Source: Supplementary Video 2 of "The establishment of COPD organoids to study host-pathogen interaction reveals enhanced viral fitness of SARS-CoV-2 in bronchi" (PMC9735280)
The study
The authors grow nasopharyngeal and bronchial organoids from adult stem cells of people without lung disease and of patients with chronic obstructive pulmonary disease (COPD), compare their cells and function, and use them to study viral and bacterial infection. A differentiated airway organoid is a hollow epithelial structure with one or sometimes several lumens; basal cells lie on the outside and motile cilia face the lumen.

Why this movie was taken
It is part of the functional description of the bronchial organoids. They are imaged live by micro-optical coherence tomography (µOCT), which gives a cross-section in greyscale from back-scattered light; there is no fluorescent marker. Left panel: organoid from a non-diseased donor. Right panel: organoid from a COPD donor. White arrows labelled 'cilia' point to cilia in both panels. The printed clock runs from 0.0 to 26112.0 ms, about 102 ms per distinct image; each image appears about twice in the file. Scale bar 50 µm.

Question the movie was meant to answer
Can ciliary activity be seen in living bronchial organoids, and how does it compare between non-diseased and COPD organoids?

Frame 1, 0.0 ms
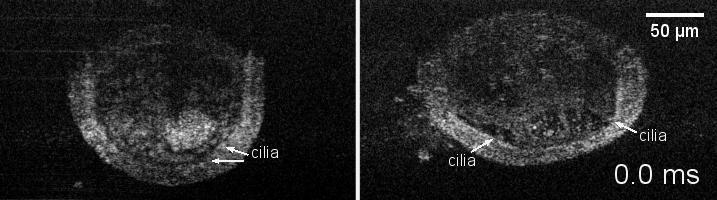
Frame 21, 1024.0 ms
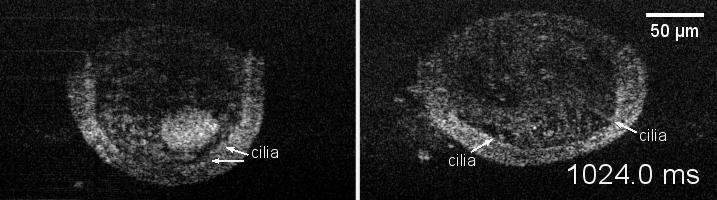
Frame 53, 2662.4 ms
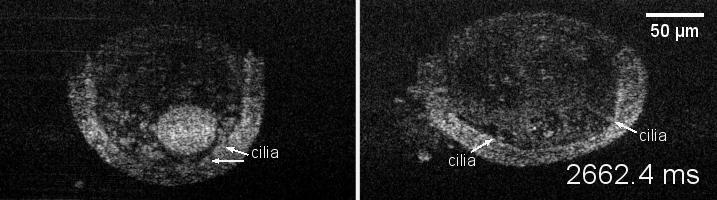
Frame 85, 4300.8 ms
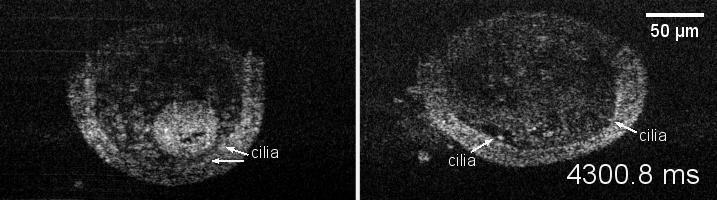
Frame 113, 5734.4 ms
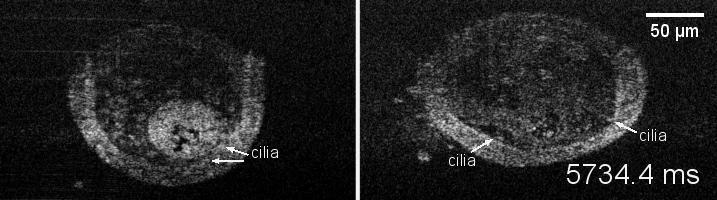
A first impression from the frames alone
The clump may be orbiting or turning about an axis tilted out of the section, so its early 'sliding without turning' could be hidden rotation. Seen: for about 17 s the clump's texture moves away from the marked cilia at nearly the same speed at every height. Its near edge hardly retreats at first, its interior is continually replaced, and its section widens from about 42 to 70 µm and later shrinks to about 50 µm. Geometry: a rigid body turning about a near-vertical axis, cut off-centre, gives uniform sideways texture motion in the section, an outline that moves less than the texture, and steady replacement of the interior. Inference: if the body were a sphere about 70 µm across, the noted widths imply through-plane travel of about 28 µm in the first 12 s and 25 µm in the next 14 s, roughly 2 µm/s. That is comparable with the in-plane speed. Cilia would then drive a three-dimensional swirl with a tilted axis, and the in-plane rotation seen after 17 s would be a change in how the swirl is cut or in its axis. The notes invoke oblique passage but not this hidden rotation.

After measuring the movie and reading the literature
Sliding clump is probably turning out of view
In one living airway organoid, a mucus-like clump that seems to slide past the cilia without turning shows, for about 10 seconds, the speckle pattern expected if it were turning like a carousel about an upright axis outside the imaged slice.

This rests on one organoid and one pass. A single section cannot show the sign of through-plane motion or the out-of-plane half of a rotation, and the other two videos cannot test it.

In the non-diseased bronchial organoid a bright, mucus-like clump passes over the ciliated floor. It seems to slide left, then to spin. The first reader asked whether the sliding is a rotation about an axis out of view, and named the test: a map of speckle decorrelation.

The observation holds in part. Core texture moves left at 3.0-3.9 µm/s in frames 100-340, equally at all heights in frames 100-260, but not in the first 85 frames. In frames 120-260 the right edge lags far behind the texture and the left edge lags less: material enters on one side and leaves on the other. The stated widths were not reproduced.

The test could be run because every frame is distinct at 51 ms. On synthetic speckle, off-axis rotation gave a V, oblique travel a nearly flat line (17-44% too high) and in-plane travel zero. In the movie an interior V is fitted in 5 of 8 windows, strongly in 3 (R2 0.95-0.96): in the two clearest windows 1.1-1.5 µm/s near x=170 px and 3-3.5 on both sides, 0.126 rad/s. Two early windows show one arm only, and the last shows none. Coarse holes were a real confound in my first estimate; the V survives contrast normalisation and local speckle width. Whole-lumen fits were poor and two-dimensional fits moderate.

Straight oblique travel is thus unlikely for frames 126-290, though not excluded earlier. Near-rigid turning about a near-vertical axis is the best reading (75%); soft shear remains possible, since in-plane strain reaches 0.036 /s. The minimum keeps nearly one lab position as the clump moves, which favours orbiting with the luminal content. The axis distance reads 29-35 µm in three windows but 51-64 µm in the next two. The cilia as driver are inferred, not tested.

Later the V fades while in-plane rotation climbs to 0.13 rad/s. A tilting axis would explain both, but the three-axis fit is unstable, and rolling or deformation would also do.

The paper mentions swirling mucus for another video; Fig. 2g shows the displaced clump without comment. Rigid-like mucus swirls are known on flat bronchial cultures. What is left as new is one case inside a closed lumen, hidden in the section. The COPD organoid shows no resolved drift.

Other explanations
1. Straight oblique travel: predicts flat decorrelation. Against it: V in 5 of 8 windows. 5% for frames 126-290; not excluded for frames 0-98, where only one arm is seen. 2. In-plane sliding or deformation only: predicts little decorrelation and edges moving with texture. 2%. 3. Soft through-plane shear without matching du/dy: not separable in one section; du/dx (up to 0.036 /s) is small against 0.126 rad/s but not zero. 15%. 4. Texture or SNR artefact (coarse holes look longer-lived): a real confound; the V survives normalisation, strong high-pass and patch-specific width, also in the top row. 4%. 5. Fixed optical column: the profile has no V after frame 336, and its minimum lies near 188-196 px in late windows. <2%. 6. For the later in-plane spin: rolling against the left wall, a different flow cell, or deformation (strain 0.03-0.04 /s). About 55% together, not excluded.

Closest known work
PMC5799192 (opened, passages) is nearest: flat human bronchial cultures, circular ciliary order drives mucus swirls of 10 µm to whole-chamber radius, often with constant angular velocity like a rigid body. Same: rigid-like mucus swirl over bronchial cilia. Differs: open flat surface, seen from above. Left as new: one case in a closed organoid lumen where the turning is hidden in a cross-section and was recovered from speckle. PMC8647008 (opened, passages): airway organoids; mucosal swirl not observed in four primary ciliary dyskinesia patients' organoids; no axis or speed in the passages returned. Titles/abstracts only: PMC4975472 (model of axisymmetric swirl in culture), PMC3553101 (µOCT of airway mucociliary transport), PMC11348193 and PMC6863465 (ultrasound speckle decorrelation for through-plane flow). PMC6376275 was sought but is not in the open collection. Eight searches returned no measured 3D swirl axis in an airway organoid lumen.

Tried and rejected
Whole-lumen-width V fits: mostly R2 0.1-0.6, speed falls again near the walls; the fit was then restricted to the clump interior, a choice made after seeing the profiles. First decorrelation estimate confounded with texture, repeated with normalised texture. Automatic outline width contaminated by granules. Three-axis fit returned nothing once, rerun: vertical component agrees with a check, x-component changes sign, floor hits its bound from frame 360. Printed overlays and the near wall contaminate the lowest row beyond about x=210. Video 1 tracker and circular kymographs: no rotation.

